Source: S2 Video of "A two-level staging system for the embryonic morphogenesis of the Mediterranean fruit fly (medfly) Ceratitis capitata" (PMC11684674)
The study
The authors use long-term light sheet fluorescence microscopy of living, transgenic medfly embryos to describe and measure their embryonic development and to set up a staging system that can be compared with other insects.

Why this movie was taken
It is part of the basic description of undisturbed development, with no experimental treatment. One embryo (dataset DS0002) of the homozygous line TREhs43-hid Ala5 _F1m2 expresses nuclear-localized EGFP ubiquitously under the fruit fly polyubiquitin promoter (greyscale; brighter means more EGFP signal). The four panels show the same embryo from four directions, from left to right 0° (ventral), 90° (lateral), 180° (dorsal) and 270° (lateral). Each panel is a Z maximum projection with image adjustment (ZA). The long axis of the embryo runs vertically; the labels do not say which end is anterior. Frames are 30 min apart, with the clock printed from 02:00 h to 64:30 h. Scale bar 100 µm.

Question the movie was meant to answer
How do the distribution of nuclei, the shape and the outline of the embryo change during development, when, and on which sides?

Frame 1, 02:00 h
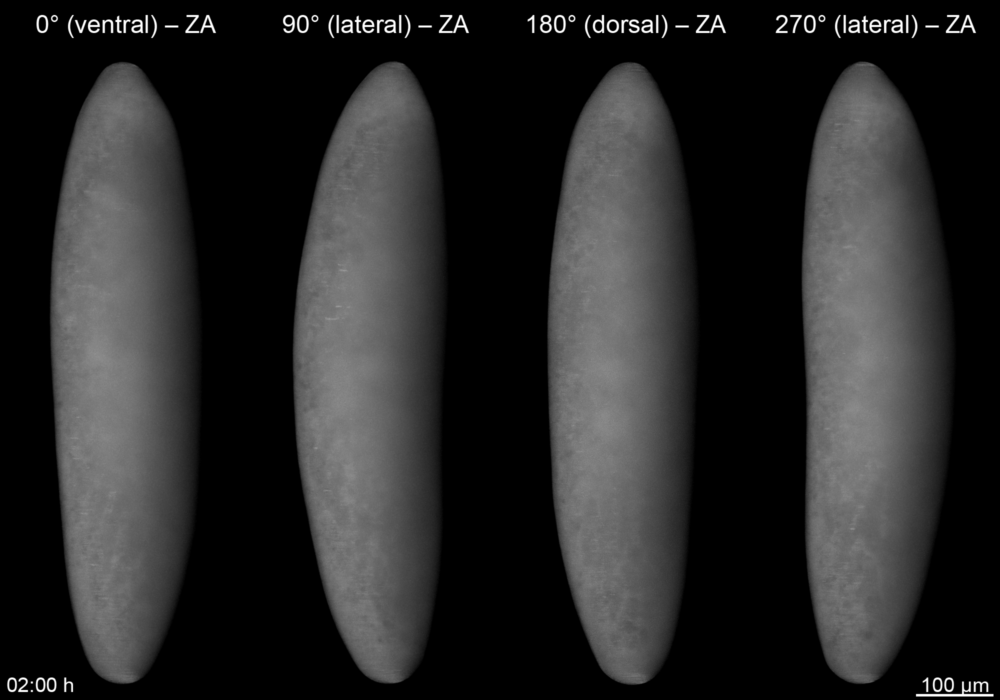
The medfly egg is a single yolk-rich cell inside a stiff eggshell, and it begins embryogenesis as a syncytium. Embryos in this recording series were bleached free of the chorion (PMC9200851), so the vitelline membrane is the remaining shell. In flies such as *Drosophila*, the nuclei divide rapidly and synchronously without cytokinesis, deep in the yolk. Most then move out to the cortex, where the plasma membrane folds in between them to form the cellular blastoderm. Gastrulation, germband extension and retraction, dorsal closure and muscle activity follow. Nuclear-localized EGFP under the polyubiquitin promoter should mark nearly every nucleus, so the four views can show when and on which sides nuclei arrive, crowd, fold inward or spread.

At 02:00 h the embryo is most likely still in early cleavage. No nuclei can be resolved at the surface in any view; the egg gives only a diffuse, mottled signal, consistent with few nuclei lying deep in the yolk. The haze is probably yolk autofluorescence plus any maternally supplied EGFP, and its one-sided falloff fits light lost in opaque yolk rather than patterned expression. The egg cell is about 820 µm long with blunt ends. The vitelline membrane itself is invisible, so a small gap at either pole cannot be excluded; in this species the yolk starts withdrawing from both poles at about this time (PMC9200851). The curvature seen laterally, convex on one flank and slightly concave on the other, reflects the egg's built-in dorsoventral asymmetry, before any morphogenesis is visible.

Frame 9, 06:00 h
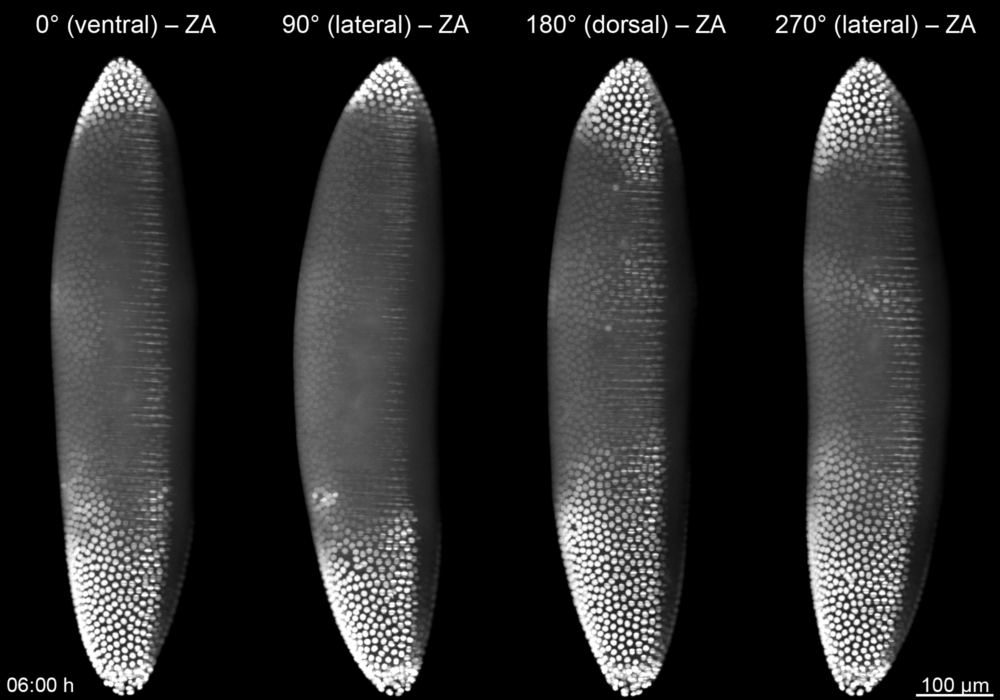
The nuclei have reached the cortex and made a syncytial blastoderm, and now divide in a wave. By 03:30 h sparse nuclei showed just under the surface in all four views, while the cytoplasm drew back slightly from both poles (about 820 to 808 µm long), leaving flattened ends. It then pushed outward again: surface bulges appeared at both ends by 04:00 h, and the embryo reached about 840 µm by 05:00 h. The rounded cluster persisting at one tip is probably pole cells, marking it as posterior. Nuclei were sharply EGFP-filled by 05:00 h and more closely packed on every side by 05:30 h, so several divisions probably came between. At 05:00 h those of the anterior trunk were already fainter than the rest, so division was out of step along the egg then too.

At 06:00 h nuclei near both poles stay sharply EGFP-filled, while those of the trunk are faint over diffuse haze. Mitosis probably explains this: nuclear permeability rises, the reporter leaks into shared cytoplasm, and it is re-imported as daughter nuclei reform. Simultaneous loss of EGFP protein from the trunk is unlikely within 30 min. One frame cannot show which way the wave travels, and a small bright patch in one lateral view is out of phase.

EGFP has become concentrated in nuclei, but every frame is scaled to nearly the same mean brightness, so the movie cannot show whether total EGFP rose.

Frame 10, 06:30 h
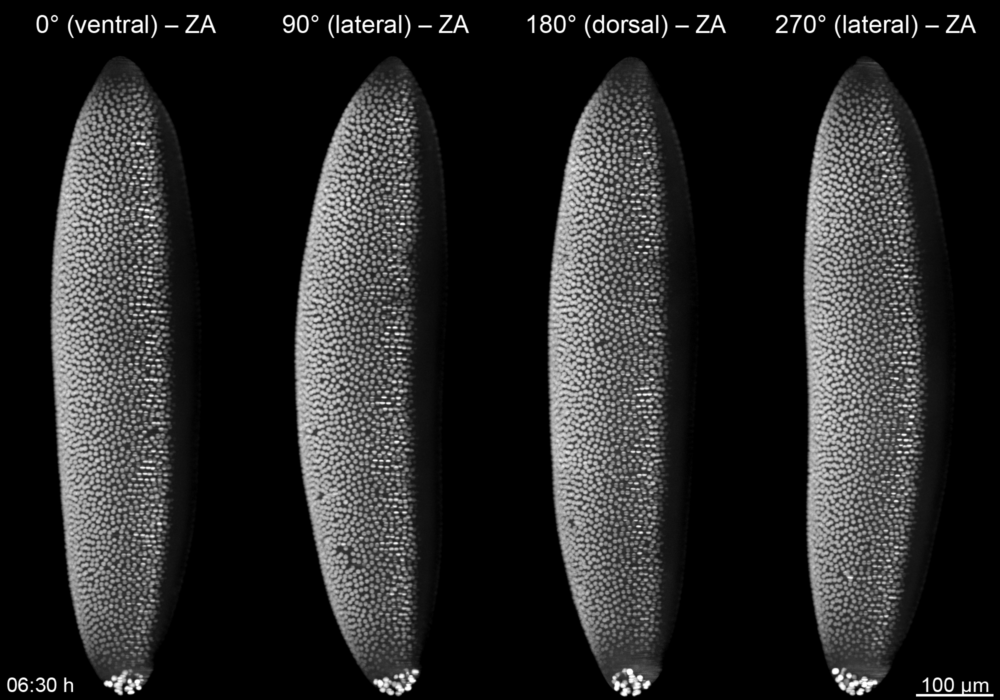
The blastoderm has completed another syncytial division across almost the whole surface. In the trunk, EGFP is back in discrete nuclei that are smaller and more tightly packed than before, as expected if daughters share the cortex and re-import reporter released at mitosis. That supports the earlier mitosis reading and now suggests a direction: the large, bright nuclei near both poles had not yet divided at 06:00 h and are now small and crowded too. The extreme tips remain diffuse, so they are probably last, with the wave running from trunk to poles.

The posterior cluster did not join in. Its nuclei stay large and intensely EGFP-filled, consistent with pole cells already separated from the shared cytoplasm.

Small gaps have opened in the layer, one in the 90° view where the out-of-phase patch had been. Failed nuclei probably sank into the yolk there, as happens in *Drosophila*. The outline shows no gastrulation, and a nuclear marker cannot reveal whether membranes are growing inward.

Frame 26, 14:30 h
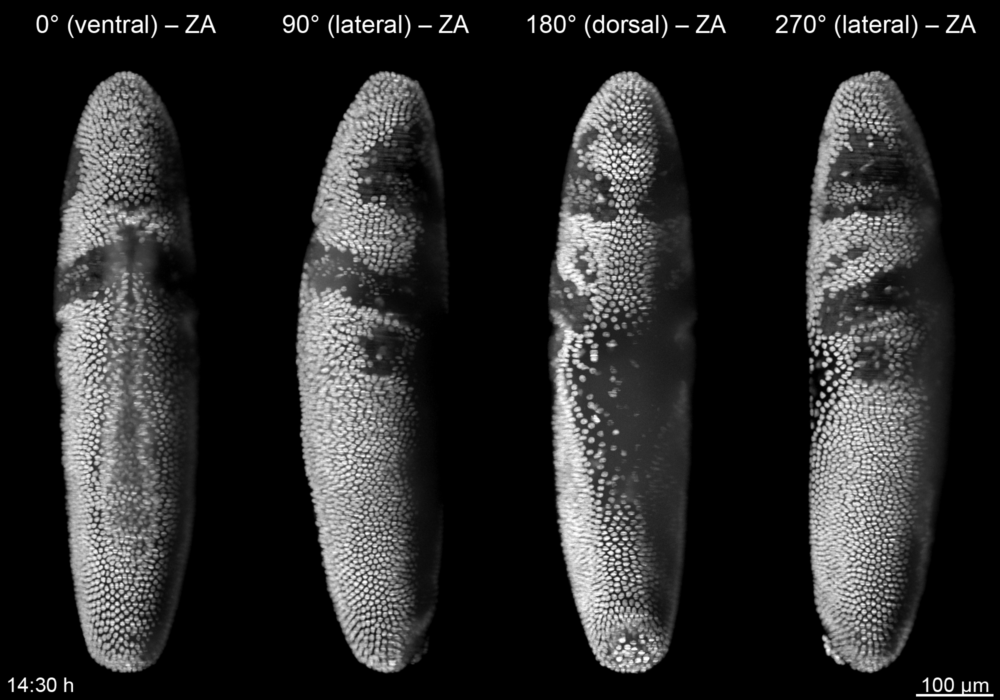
Gastrulation is under way after a long pause. From 07:00 to about 12:00 h the blastoderm stayed a single layer with fairly steady nuclear density, its tips filled in and gaps closed. Cellularization probably happened then. At 12:30 h nuclei on the posterior dorsal side were unevenly spaced, the first sign of rearrangement, and the layer looked even again by 13:00 h.

The sheet then reorganised in steps. By 13:30 h shallow notches and a disturbed band had appeared around mid-body, ventrally and on the flanks. By 14:00 h a broad ventral strip had blurred in the middle of the body and dorsal nuclei had begun to spread apart opposite it. Now the strip has narrowed and lengthened into a trough, consistent with mesoderm invaginating. A bright transverse bar crosses its front end, probably the anterior midgut primordium, which invaginates there in this species (PMC9200851). Lateral notches in the anterior half are probably the cephalic furrow. Mid-dorsally, nuclei are sparse over yolk haze, as expected if prospective amnioserosa cells flatten. The bright pole cells have moved into a dorsal, ringed depression, probably on the invaginating posterior midgut plate as germband extension begins.

Sharp-edged dim patches, roughly matching on both flanks, are probably mitotic domains, where cells divide in groups and release nuclear EGFP. In *Drosophila*, timed String/Cdc25 transcription sets these. Local infolding could contribute. Since 13:00 h both poles have rounded and drawn inward, shortening the embryo from about 835 to 793 µm.

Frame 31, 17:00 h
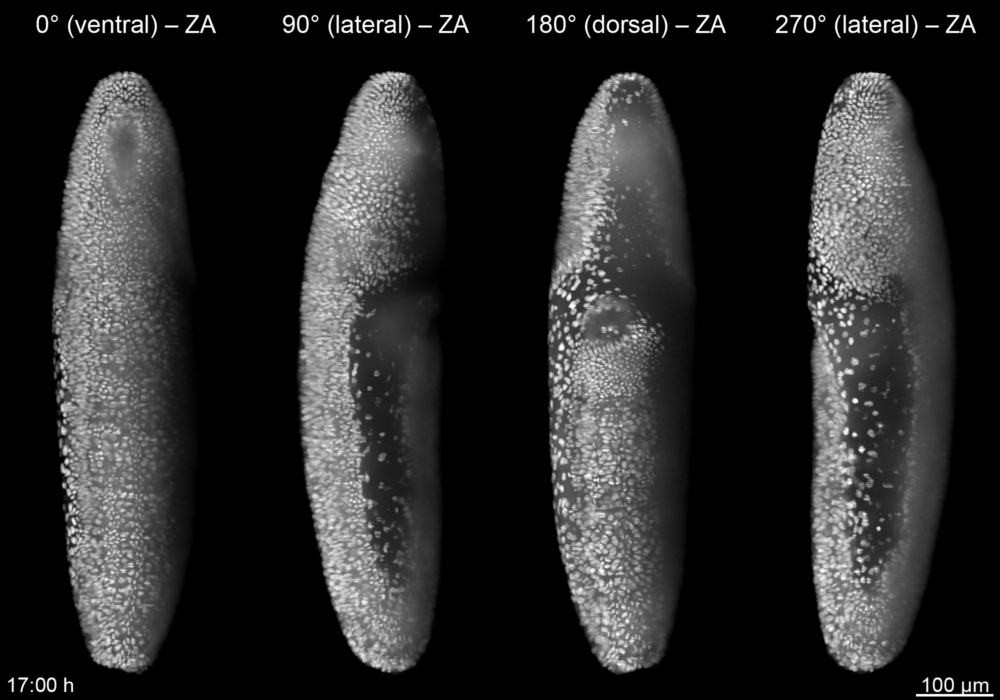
The germband has extended rapidly, folding the trunk's tail end over the dorsal side. The ringed midgut depression carrying the pole cells travelled from near the posterior tip to just behind the head, roughly 400 µm, moving fastest around 15:00–16:00 h and slowing slightly after. In *Drosophila*, convergent cell intercalation driven by polarised myosin II, helped by the pull of midgut invagination, powers this; both probably act here. Fewer bright pole-cell nuclei remain visible in the depression, consistent with their being carried inside.

The large, sparse nuclei, probably amnioserosa, have been displaced from the dorsal midline into strips along both flanks, between the germband's ventral and dorsal limbs.

Ventrally, the trough narrowed to a midline groove by 15:00 h and then sealed, so mesoderm internalisation is probably complete. From 15:30 h a dim oval marks the ventral head, probably the invaginating stomodeum. The dim lateral patches refilled with smaller, denser nuclei, supporting the mitotic-domain reading.

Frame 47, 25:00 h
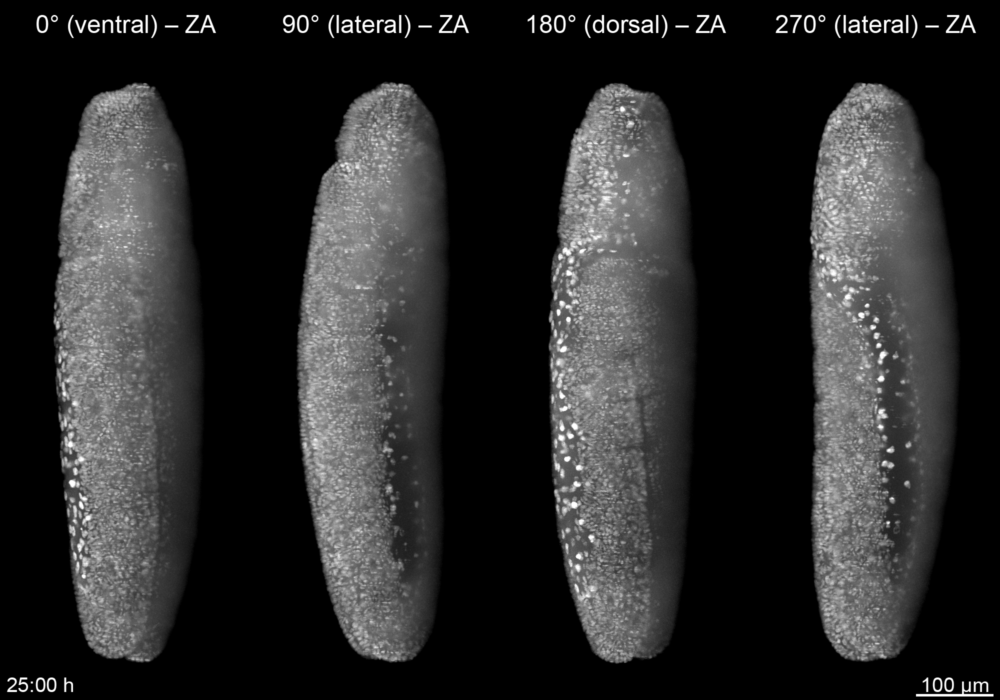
The germband has finished extending and is holding its folded shape while its cells multiply and the whole embryo turns inside the shell. The tail end advanced roughly another 50 µm, the midgut opening disappeared inside by 18:30 h, and the limb still abuts the back of the head, so retraction has not begun. Germband nuclei became smaller and denser, probably through further mitoses, whereas amnioserosa nuclei stayed large, sparse and bright; in *Drosophila* these cells leave the mitotic cycle.

The amnioserosa strips record the turning. Both shifted the same way around the long axis by 18:30 h. The posterior trunk then reversed first, slanting both strips until the anterior trunk caught up between 23:30 and 25:00 h. Because the egg's asymmetric outline kept its orientation, the embryo itself rolled and twisted; what drives this is unclear.

Midline grooves, probably neural, now mark both limbs. A notch sets off the front of the head, probably early lobe formation, and both poles have drawn inward.

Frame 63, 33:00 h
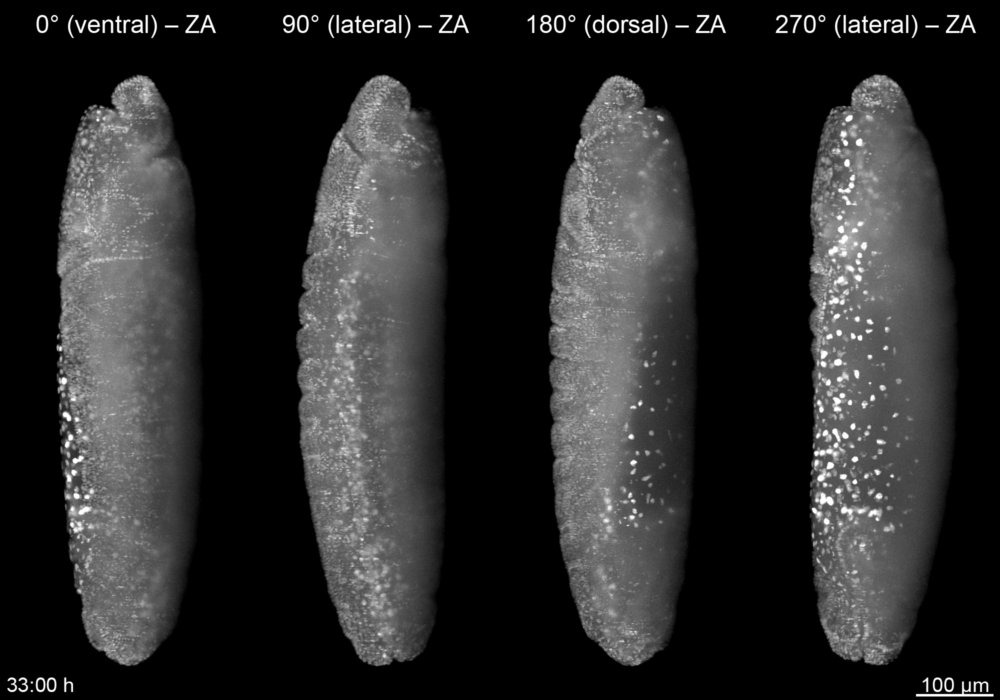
The germband retracts, unfolding the trunk so that its tail end returns to the posterior. Its leading edge had barely moved by 26:30 h, then withdrew from behind the head by about 350 µm, fastest around 27:30–29:00 h and nearly finished by 30:30 h.

As the limb withdrew, the two flank strips of amnioserosa merged into one broad sheet over the yolk, its large nuclei spread out across the dorsal opening. In *Drosophila*, changes in amnioserosa and germband cell shape, with amnioserosa signalling, drive retraction; the same is plausible here. A crowded row of bright nuclei marks the sheet's posterior edge.

Regular bulges now scallop the flank, showing segmental furrows. A rounded lobe stands out at the head tip behind a deep notch, probably the clypeolabrum.

The embryo then rocked about its long axis instead of rolling one way. It turned roughly a quarter between 30:30 and 31:30 h, so the amnioserosa came into the 0° view; it was back at its starting orientation by 32:00 h, slightly past it by 32:30 h, and has now swung partway out again in the first direction. Its dorsal side faces near 270°, so the 90° view is roughly ventral, and its longitudinal strip of larger nuclei is possibly the nerve cord region. Dorsal closure is not yet evident.

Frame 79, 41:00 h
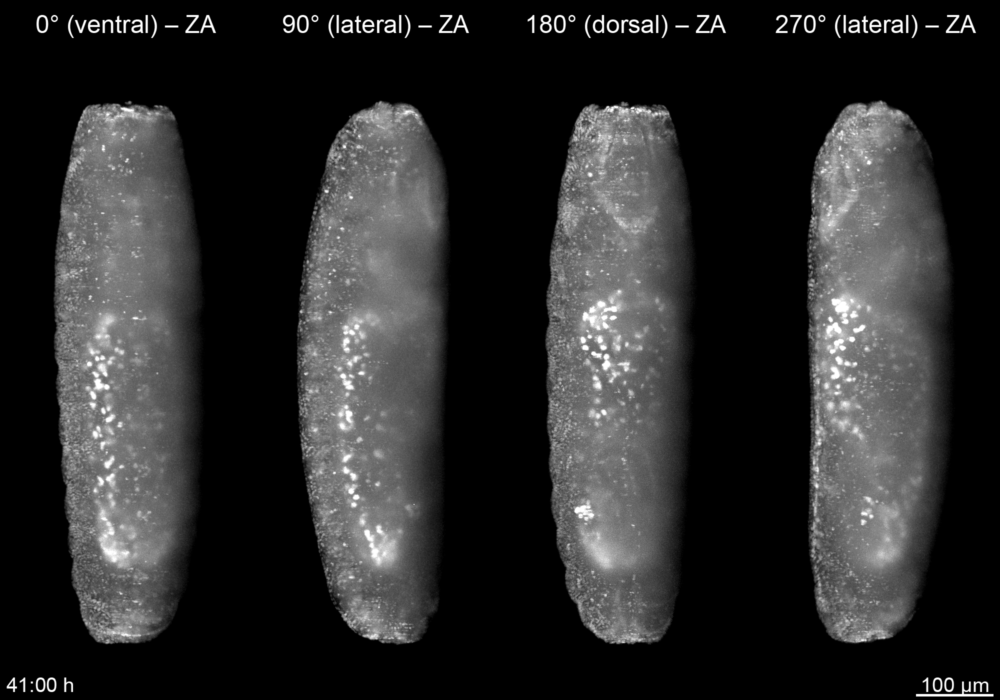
The embryo is carrying out dorsal closure and head involution together. By 33:30 h it had rolled back and stayed, with its back facing about 180°. The amnioserosa, until 35:30 h a strip from head to posterior trunk, then shortened mainly from the front. Its nuclei crowded along a narrowing line at 38:30–39:30 h, and by 41:00 h the dark yolk window was gone. In *Drosophila*, amnioserosa contraction and an epidermal actin cable drive this. The large nuclei remaining may already lie beneath the epidermis; a projection cannot settle that, so loss of the window does not prove that the epidermis has fused.

The clypeolabrum stretched forward until about 36:00 h and swung ventrally: at 35:00 h a notch separated it from the dorsal head, but by 36:30 h it ran into the dorsal head and the notch lay beneath it. It then withdrew by 39:30 h, leaving a blunt head with an internal V-shaped fold, probably the frontal sac. Both ends retracted, shortening the embryo by roughly 70 µm after 36:00 h, and segmental bulges flattened.

From 37:00 h bright ventral nuclei increasingly traced the yolk's edge, probably midgut or yolk nuclei, so my nerve-cord label for the earlier strip is doubtful. Compact clusters on both posterior flanks are probably gonads containing pole cells.

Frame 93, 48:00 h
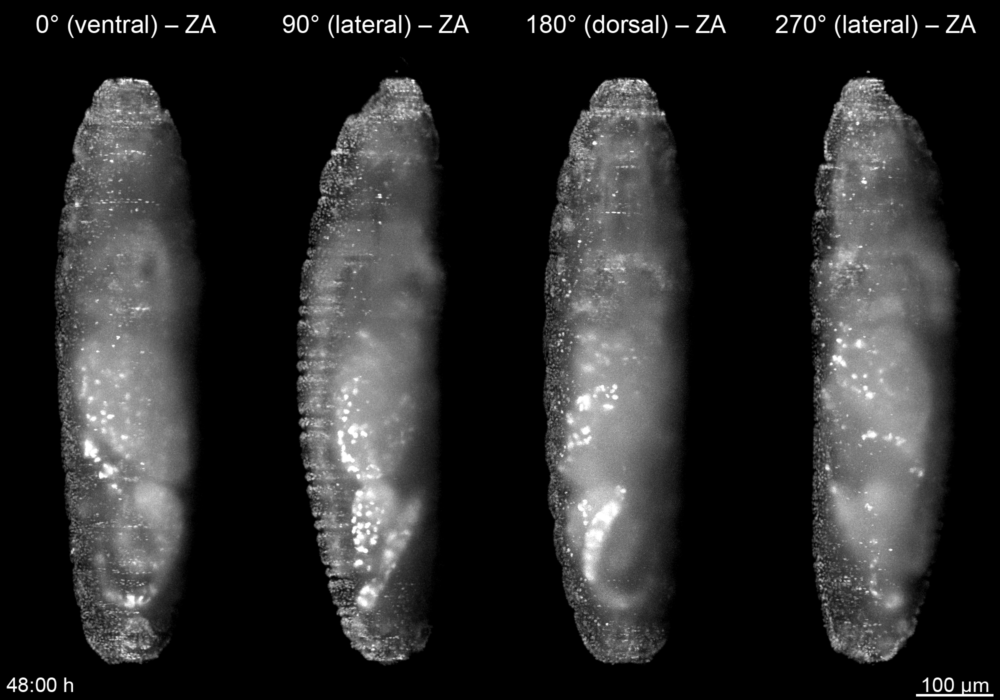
The embryo completes its dorsal surface, finishes shaping its head and turns its yolk-filled midgut from a simple sac into a folded tube. Published staging of this embryo puts complete fusion of the dorsal epidermis at 43:30 h (PMC9200851); these projections cannot resolve the seam. At 42:00 h the head tip was split by a midline cleft, probably an open stage of head involution. The cleft shallowed by 43:30 h and closed by 44:30 h, and the head then narrowed into stepped, ring-like folds. The presumed frontal sac lengthened backward, becoming paired longitudinal lines, probably around the pharynx. The body regained about 60 µm, mostly by 44:30 h.

Midgut folding began posteriorly at 43:30 h, formed a loop by 44:30 h and sharpened through 48:00 h. In *Drosophila*, visceral muscle and endoderm make such constrictions under Hox-controlled Dpp and Wingless signals. The large bright nuclei regroup along these folds, so most are probably midgut or yolk nuclei, including many dorsal ones I had considered amnioserosa.

From 45:30 h the ventral epidermis formed fine transverse ridges, distinct by 47:00 h, probably future creeping welts. The published staging counts muscular movement from 43:30 h, but rows of repeated spots do not prove it here, and the head tip stays at the same level in all four views to within about 4 µm.

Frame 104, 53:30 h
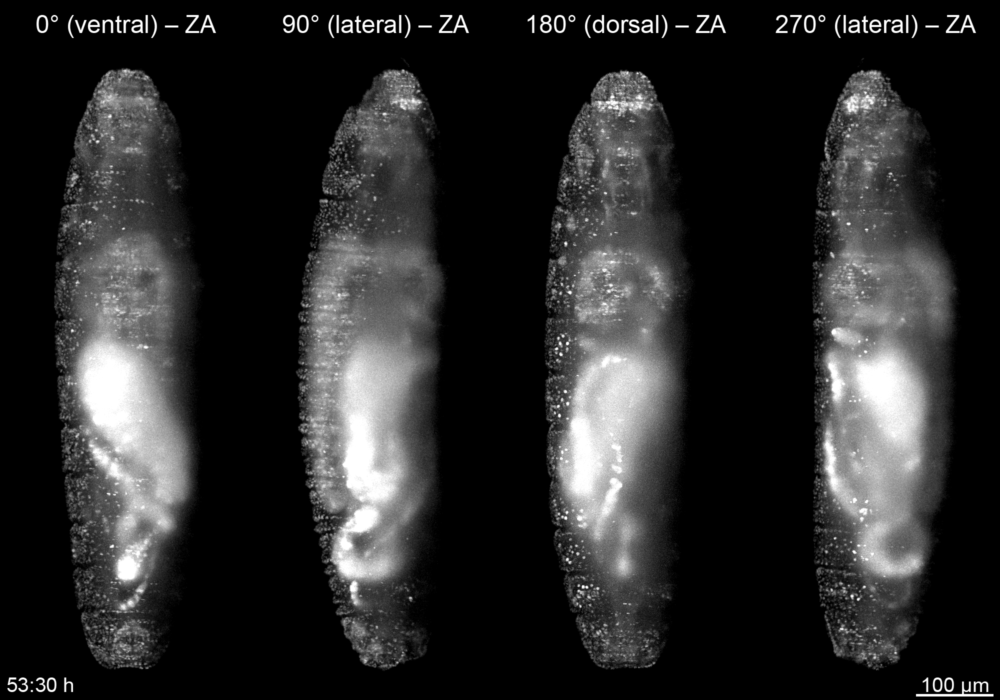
The midgut lengthens into a narrower, coiled tube and concentrates its remaining yolk in one chamber, and the body makes its first clear movement. At 53:00 h nuclei over the posterior flank are drawn into arcs in the 0° view, while the head stays sharp and the other views look still. The hind body therefore moved during that one stack, most likely by a brief muscle contraction, and was back in place by 53:30 h.

The gut's scattered large nuclei gathered into rows by 50:00–51:00 h and then formed nearly continuous lines along the gut folds. This favours gut-wall cells over free yolk nuclei, although narrow Malpighian tubules could account for some lines. At the posterior, the broad yolk loop gave way to slender coils, with a clear ring by 52:30–53:30 h. A hook near one flank at 51:30 h was gone by 52:00 h, so the gut is shifting quickly, through its own contractions or body movement.

The main chamber's diffuse glow rose steadily relative to the rest of the body, possibly from concentrated yolk or EGFP released by dying cells; the frames share a common mean brightness, so only this ratio is informative.

Two rounded dorsal lobes and a ventral band stopping short of the tail, now about 360 µm long, are probably the brain and a condensing nerve cord. Larger nuclei stand out beneath the flank epidermis, possibly in fat body or muscle, and a bright collar marks the dorsal head.

